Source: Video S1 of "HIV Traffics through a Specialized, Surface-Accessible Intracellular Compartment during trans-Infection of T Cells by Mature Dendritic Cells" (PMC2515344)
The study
The authors use fluorescence microscopy to follow labelled HIV particles in human dendritic cells, and ask how these cells pass virus to CD4 T cells without first being infected themselves (trans-infection).

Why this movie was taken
It is one of the live recordings of dendritic cells meeting T cells. LPS-matured, monocyte-derived dendritic cells were given HIV for 1 h at 37°C, washed and plated on a glass coverslip dish; Jurkat LTR-GFP T cells (marked by low GFP expression) were then added. In the virus, GFP-Vpr (green) marks the core and S15-RFP (red) marks the lipid membrane; overlap looks yellow. Fluorescence is a projection of the whole cell volume, merged with transmitted light; part of the movie shows fluorescence only. Images are 2 min apart, starting once a dendritic cell-T cell contact was found. The printed clock runs from 0 to 66, taken to be minutes. No scale bar is visible in the frames seen. Arrows were added by the authors.

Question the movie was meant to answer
Where is the virus during contact between the cells, and does its position or labelling change over time?

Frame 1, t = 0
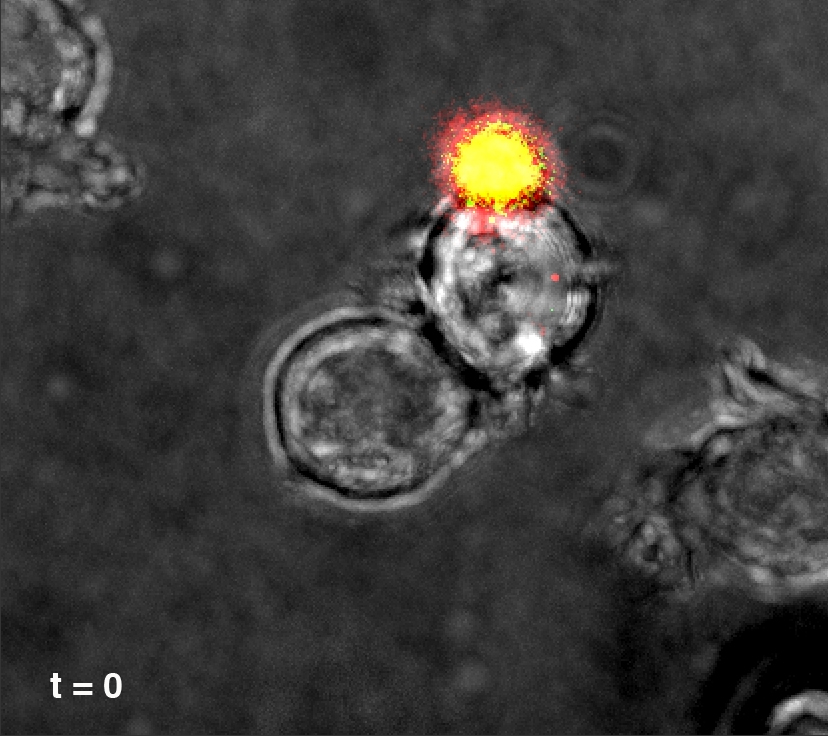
A mature dendritic cell is holding a large store of HIV while it touches a neighbouring cell, probably the Jurkat T cell. The upper cell, with fringed membrane projections, is probably the dendritic cell because it carries the virus; its smooth, round neighbour fits a lymphocyte, although its low GFP is not evident here. In other work, mature dendritic cells capture HIV through surface receptors and gather it in a membrane-bound pocket, then pass it across a contact (the infectious synapse) to CD4 T cells, where the viral envelope protein engages CD4 and a coreceptor.

GFP-Vpr and S15-RFP overlap in one dense mass at the dendritic cell's edge, as expected for many particles that still have both core and membrane. Fusion would strip S15-RFP from a particle and leave Vpr alone, but a cluster this bright could hide single fused particles. The S15-RFP fringe may be glare or membrane without cores, and the few faint specks elsewhere are too small to interpret.

The store lies on the side away from the contact, so the contact has not yet drawn the bulk of the virus to it. Projection cannot show whether the mass is inside the cell or on its surface. The movie will test whether it moves to the contact, and whether particles cross with both labels.

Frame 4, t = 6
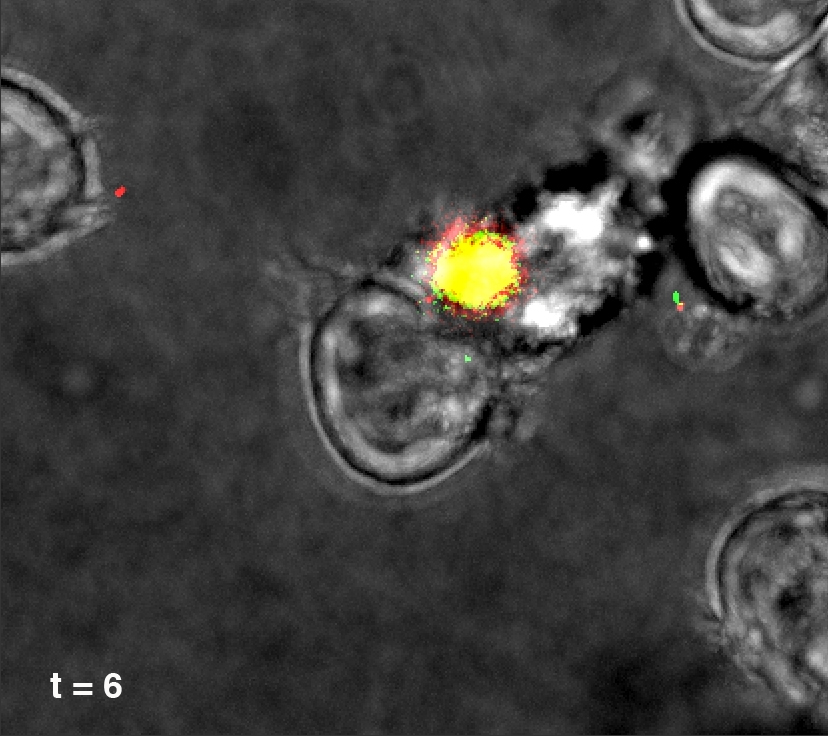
The virus-bearing cell has brought its HIV store to the contact. The mass swings round the cell from the far side to the border with its neighbour, mostly in the last 2 min, and remains compact and double-labelled, as if particles move together in one compartment or surface patch. The cell meanwhile puts out blebs or ruffles on its free side, then elongates away from the neighbour, so it is probably repolarising. In other work, actin remodelling lets mature dendritic cells polarise such stores toward T cells (PMC3640963). Here, active transport or the whole cell rolling would look alike, and projection could exaggerate the closeness.

No transfer is established. A tiny Vpr-only speck over the neighbour could be a core that has lost its membrane label, but it could equally lie above that cell or be noise.

The neighbour also extends ruffles at times, so its smooth outline was a weak reason to call it the T cell.

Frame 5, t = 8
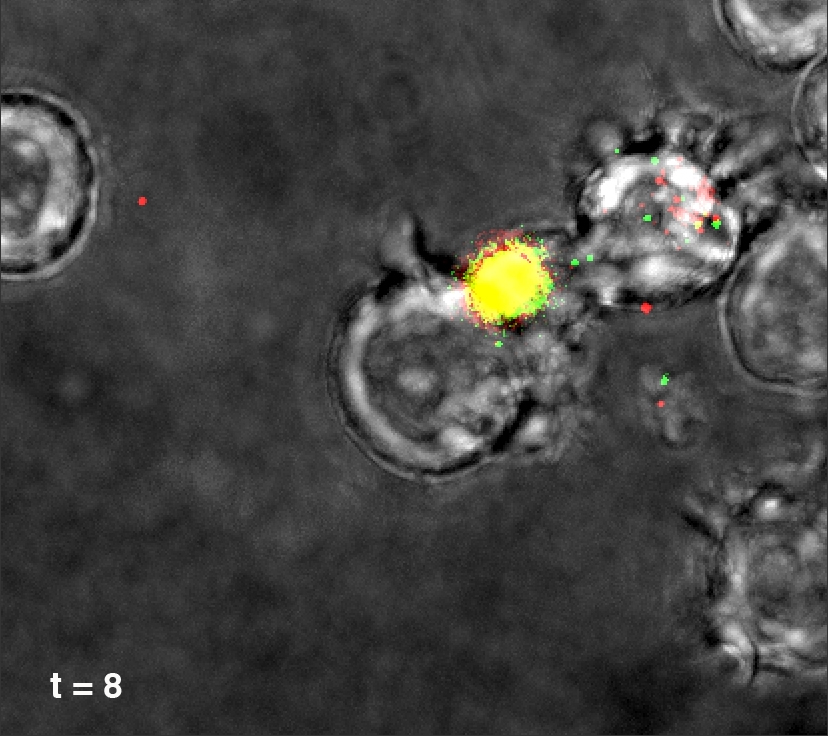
The virus-bearing cell's body pulls away from its neighbour, while the HIV store stays at the contact. The body rounds up some distance off, joined to the store by what looks like a narrow neck, so the store probably sits in a trailing, tethered extension. Adhesion at the contact would hold it there as the cell contracts or crawls. The mass abuts the neighbour so closely that either cell could own it here, but in a companion recording with a GFP-marked T cell the store likewise stays at the contact, in an extension of the retracting dendritic cell. It stays compact and double-labelled, giving no sign of bulk fusion.

Scattered specks now appear over the retracted body, some with S15-RFP and about as many with Vpr, few with both. They could be separate particles, shed label or autofluorescence newly visible as the cell changed shape. Vpr-only specks in the virus-bearing cell show that missing S15-RFP does not by itself mean fusion with a target.

A Vpr-rich speck again lies over the neighbour beside the store, now with a trace of S15-RFP. That makes noise less likely and weakens a fused core. Movement between colour exposures could also split the two labels of one intact particle.

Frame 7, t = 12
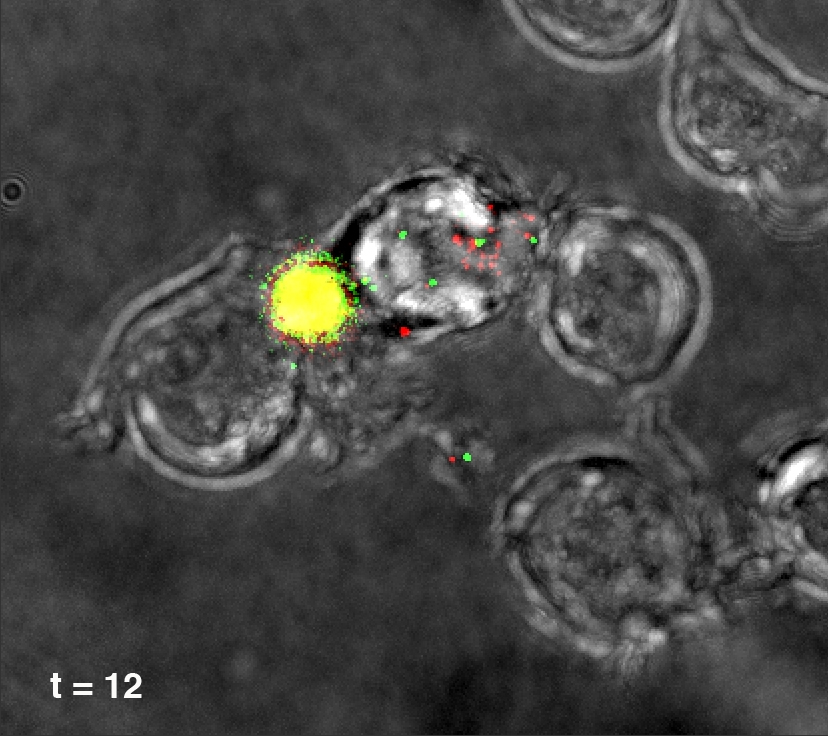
The virus-bearing cell's body closes most of the gap it opened at t = 8, mainly within 2 min, so the retraction was brief and the contact held. The stretched neck gives way to a body abutting the HIV store, which stays compact and double-labelled at the same border. Adhesion there probably resisted the pull while cortical actin relaxed or the cell crawled back. The body also presses against another round cell, but the store does not shift toward that contact.

The neighbour spreads a sheet-like veil on its free side. Veils are typical of mature dendritic cells, but a GFP-marked Jurkat cell in a companion recording also throws out ruffles and processes, so the veil does not tell the two cells apart.

S15-RFP specks fade as focus changes at t = 10 and return over the same body, so they belong to that cell, though autofluorescence remains possible. The Vpr-only speck beside the store keeps nearly the same offset from it, suggesting something tethered nearby, with no sign of a core moving deeper into the neighbour.

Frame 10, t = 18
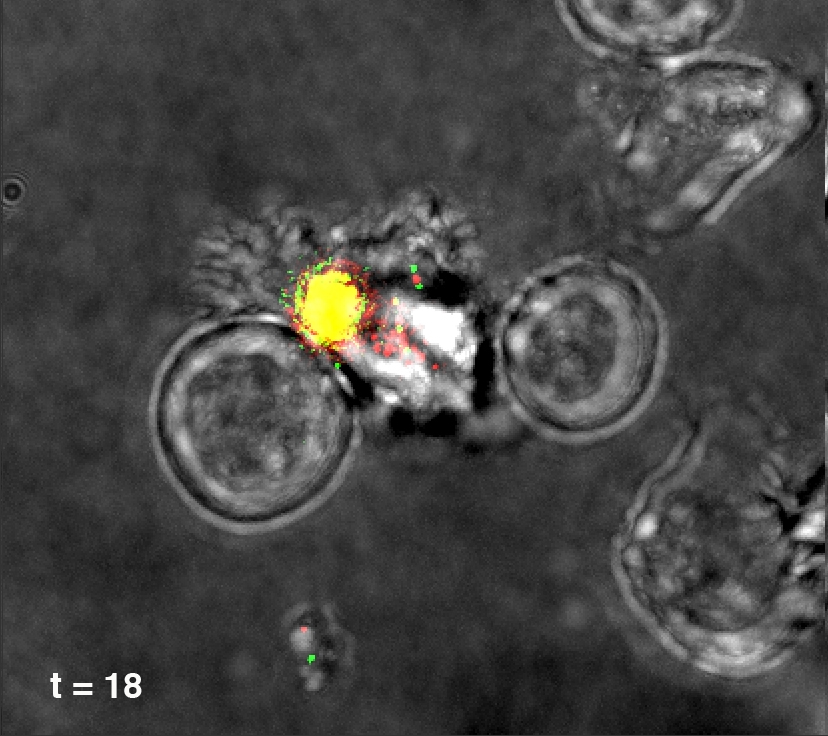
The virus-bearing cell contracts its body back against its neighbour and spreads a frilled membrane sheet around the contact, while the HIV store stays at their border. Its body becomes compact and thick by t = 16, and the frills stand out by t = 18, so actin is probably driving both the contraction and the ruffling.

The neighbour withdraws its veil and rounds up, and the store now lies largely outside its clear outline, among the frills. This strengthens the first assignment of the store to a dendritic cell touching a lymphocyte, although some frills could still be the neighbour's.

GFP-Vpr and S15-RFP still overlap in the store. Its bright core is about a fifth smaller than at t = 12, but bleaching, focus or tighter packing could explain that, and no matching signal appears in the neighbour. S15-RFP specks reappear closer to the store, probably because the body has turned or folded. A Vpr-only speck is again visible at the border, no deeper inside the neighbour.

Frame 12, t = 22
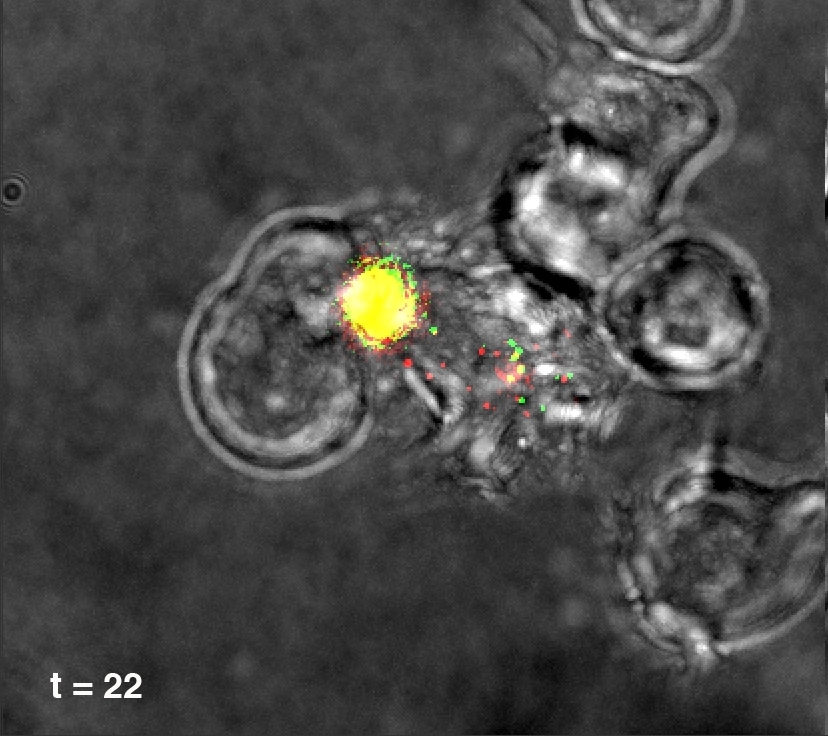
The virus-bearing cell relaxes from its compact shape and flattens along the contact, while its neighbour pushes out a lobe beside the HIV store. The thick body thins by t = 20 and becomes a broad, ragged sheet by t = 22, probably as contractile tension falls and actin-driven spreading takes over. The neighbour's lobe arises where frills lay at t = 18, so some frills I gave to the virus-bearing cell may have been the neighbour's. Other round cells crowd against the sheet's far side, but the store remains at the original border, compact and double-labelled.

Specks disperse as their cell flattens, and several now carry both GFP-Vpr and S15-RFP. This favours some virus held outside the main store, perhaps in endosomes or on the surface, though broad autofluorescence could mimic double labelling.

The Vpr-only speck is no longer evident over the neighbour; one now lies on the virus-bearing cell's side of the store. That weakens the case for an entered core, and no transfer is established.

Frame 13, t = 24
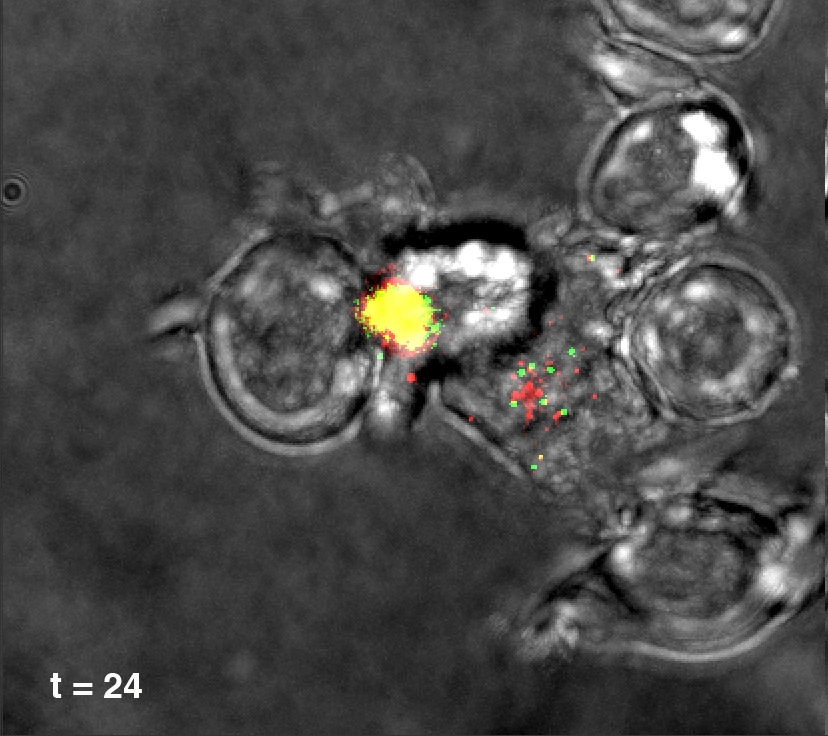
A thick, refractile body now lies against the HIV store, which is flanked on two sides. It may be a third cell that crawled over the virus-bearing cell's sheet: the refractile body seen on the sheet's far side at t = 22 has left that spot, and a move of about one cell width in 2 min is feasible for a motile T cell. However, that body may have been the tip of an elongated cell that pulled back, because a rounded cell with refractile spots now sits just beyond the sheet. A bulge of the virus-bearing cell itself would then explain the new body.

The sheet spreads further among the surrounding cells with a straight, taut free edge, consistent with adhesion and tension. The original neighbour withdraws its lobe and rounds up, while the store keeps close to their border, compact and double-labelled.

S15-RFP specks gather over the sheet's middle, ringed by specks mostly of GFP-Vpr alone. Fewer overlap than at t = 22, so my suggestion of intact particles there is weaker; vesicle motion between exposures or autofluorescence could explain the change. Neither adjoining cell shows clear virus uptake.

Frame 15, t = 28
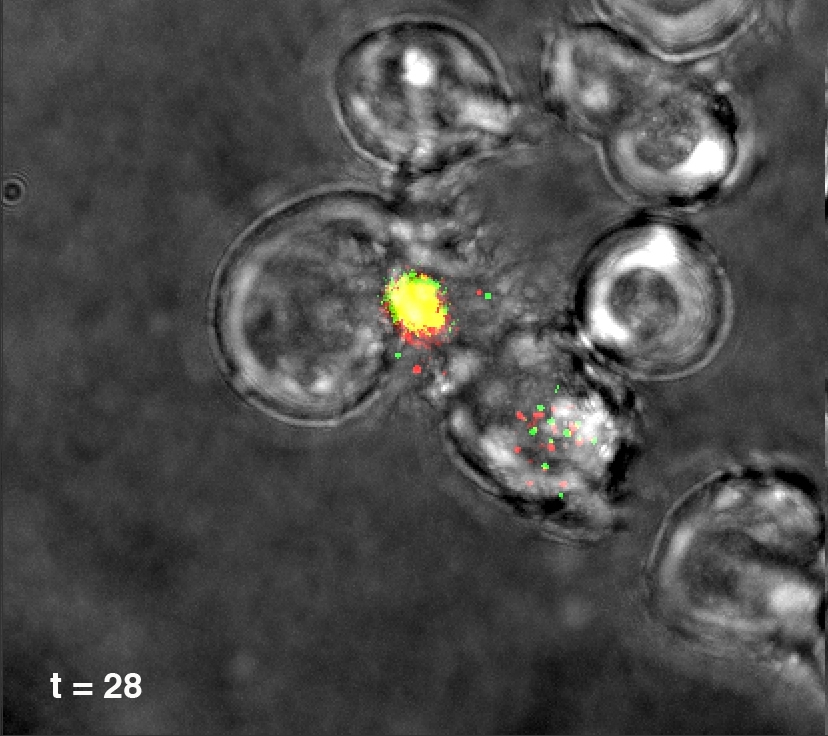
The virus-bearing cell pulls its speck-filled body into a compact mass away from the HIV store, as at t = 8, while the store again stays at the neighbour's border. The sheet retracts mostly by t = 26. By t = 28 a thin veil fills the space between store and surrounding cells, so the store probably sits in a flattened, adherent extension, although the veil's owner is unclear. The neighbour broadens and ruffles around the store at t = 26, then rounds up.

The thick body beside the store shrinks to a refractile patch around it at t = 26 and is gone by t = 28, when a round cell sits above the neighbour. A motile T cell that visited and left would fit, but the body may have flattened into the veil while another cell arrived.

The store keeps both labels but covers little more than half the area it had at t = 22, already by t = 26, perhaps from packing, bleaching, focus or loss of particles. A Vpr-only speck and an S15-RFP speck keep roughly their spacing beside it, suggesting tethering to the same membrane. The first lies where the speck I thought lost at t = 22 had been, but no deeper, so entry remains unsupported.

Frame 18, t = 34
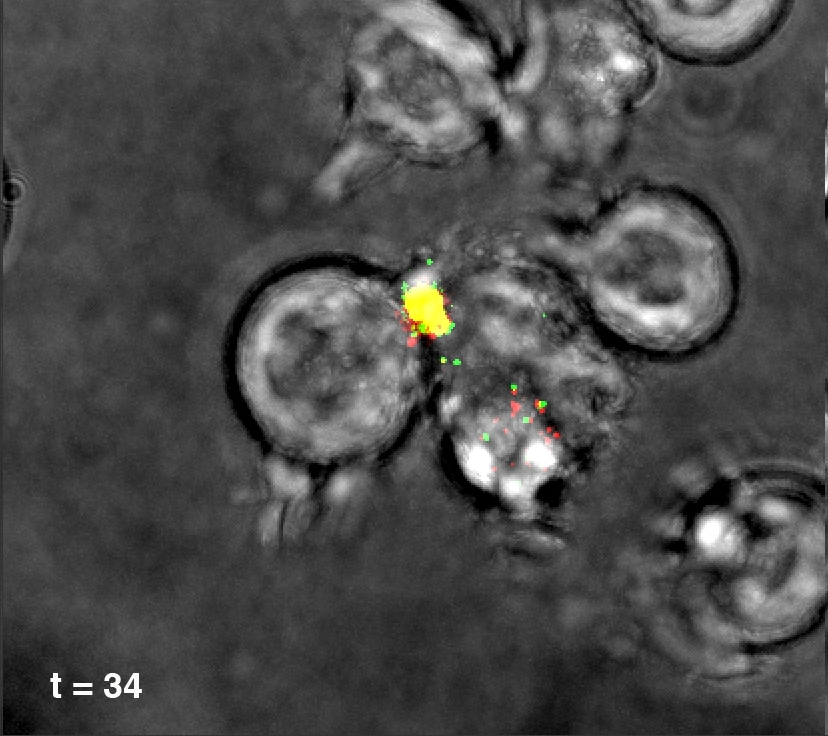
The virus-bearing cell spreads, then gathers itself back against its neighbour, while the HIV store stays at their contact. Its compact body flattens into a broad sheet beneath the round cell on its far side by t = 30, carrying its specks outward. It then draws in and thickens beside the neighbour by t = 34, probably through alternating actin-driven spreading and contraction. Its ruffled membrane now reaches the store, supporting the idea that the veil was its own.

The neighbour throws out a thick lobe beside the store, then rounds up with frills on its far side. The cell above it moves off, and the round cell opposite extends a process toward the veil, but the store follows neither.

The store remains double-labelled and looks larger at t = 32 than at t = 34, so its smaller size at t = 28 is weak evidence for particle loss. The border Vpr-only speck is no longer evident at t = 34, while specks lie between store and body, one apparently double-labelled. Entry remains unsupported.

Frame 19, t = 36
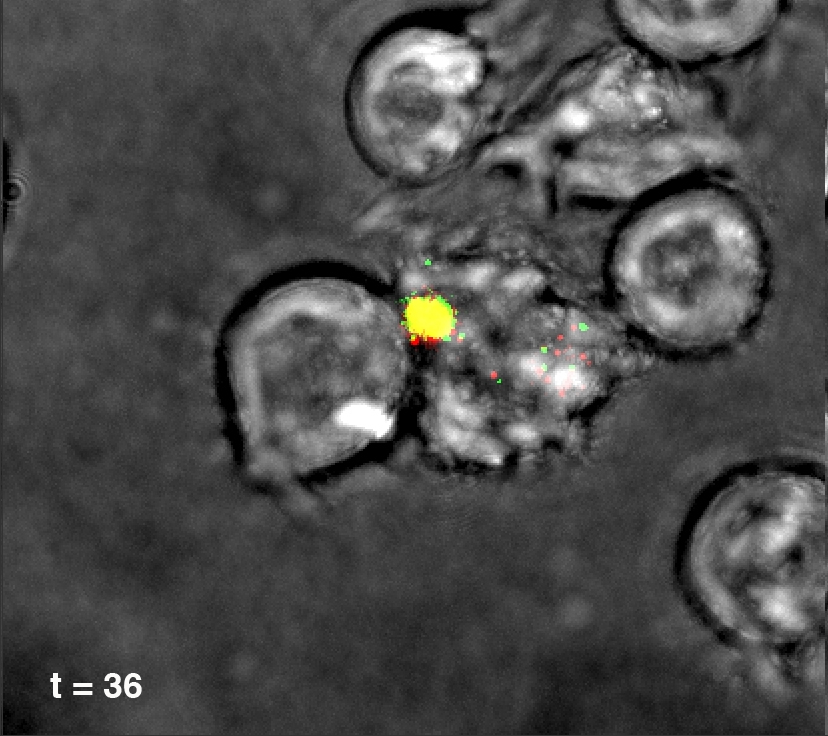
The virus-bearing cell rearranges its body without moving the HIV store from the neighbour's border. Its smooth, partly spread body becomes a lumpy, ruffled mass filling the space between the neighbour and the round cell opposite, probably through actin-driven contraction and ruffling. The scattered specks shift together from the cell's free end toward that round cell, as expected if cytoplasm or a vesicle-rich region carries them. They remain mostly single-labelled, so they do not establish a second pool of intact virus.

The neighbour draws in most of its frills, and the round cell opposite withdraws its process.

The double-labelled store becomes rounder and appears mostly outside the neighbour's edge, favouring retention by the virus-bearing cell. Its S15-RFP and Vpr fringes lie on opposite sides, as uneven packing of label or movement between exposures would produce; this is no evidence of fusion. A Vpr-only speck above the store barely moves and shows no entry.

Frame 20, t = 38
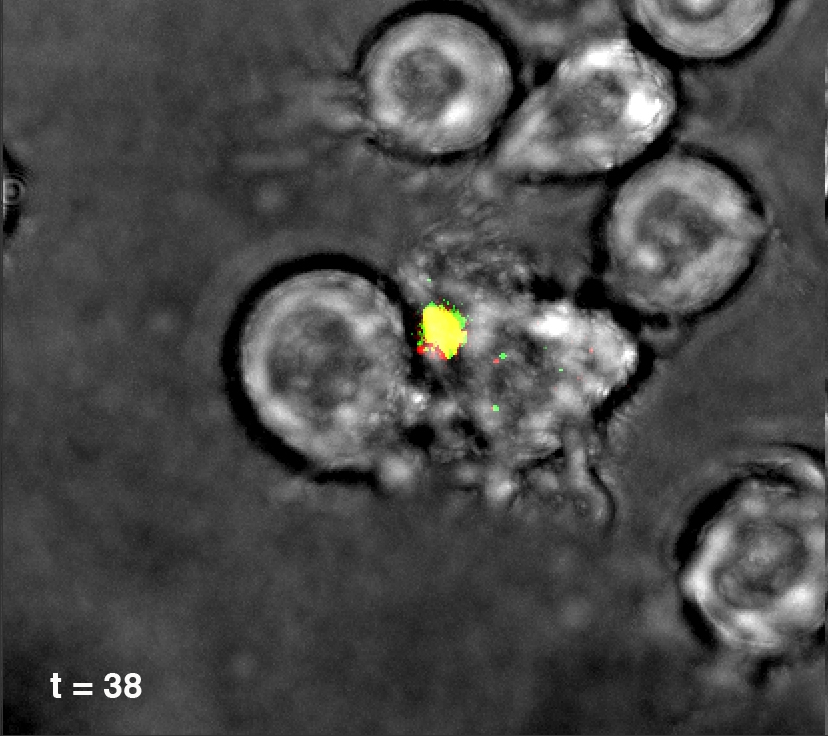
The virus-bearing cell draws its far end into a smooth, thick lobe beside the round cell opposite, and pushes finger-like projections from its free side. Cortical contraction at one end and actin-driven protrusion at another probably explain this mix, a restlessness typical of mature dendritic cells. The neighbour rounds up, though small blebs, whose owner is unclear, remain at the lower contact.

The HIV store shifts slightly away from the neighbour and now lies just outside its clear outline, over the virus-bearing cell's membrane. This favours retention by that cell, but does not show a lasting retreat from the contact. The store stays double-labelled, with its S15-RFP and Vpr fringes on much the same sides as at t = 36. Such persistence makes chance movement between exposures less likely and fits label packed unevenly within the store, with S15-RFP richer toward the lower contact.

Most S15-RFP specks fade as their end of the cell thickens; they have faded and returned before, so this is not evidence of loss. The faint Vpr-only speck above the store remains outside the neighbour, with no sign of entry.

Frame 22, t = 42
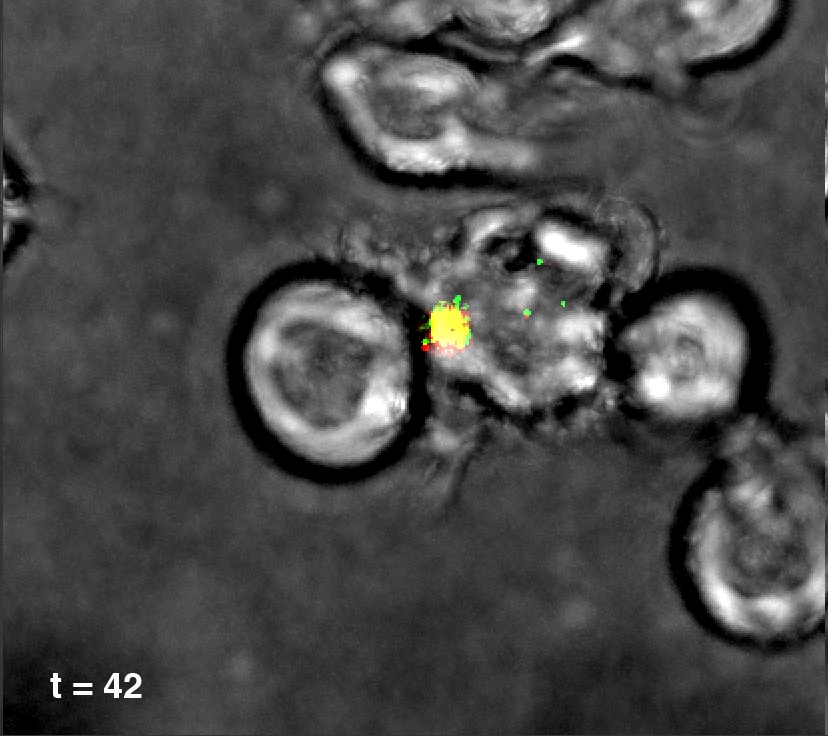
The virus-bearing cell keeps its HIV store facing the original neighbour while it reshapes the rest of its body and changes contacts. It gathers into a smoother, rounded body by t = 40, then by t = 42 raises thick ruffles and a thin, curved veil on its upper side, probably as cortical contraction gives way to actin-driven protrusion. The round cell opposite loosens its contact at t = 40; at t = 42 a round cell presses lower on that side, either the same cell having crawled round or a new arrival. The store does not turn toward it.

The neighbour is now round with a clear outline, and the double-labelled store lies just outside it, against the virus-bearing cell's body, strengthening the case for retention. Its Vpr and S15-RFP fringes keep their sides, again suggesting uneven packing of label rather than chance movement. Faint S15-RFP specks near the opposite cell at t = 40 do not persist, and the separate Vpr-only speck above the store is no longer evident. Neither shows transfer.

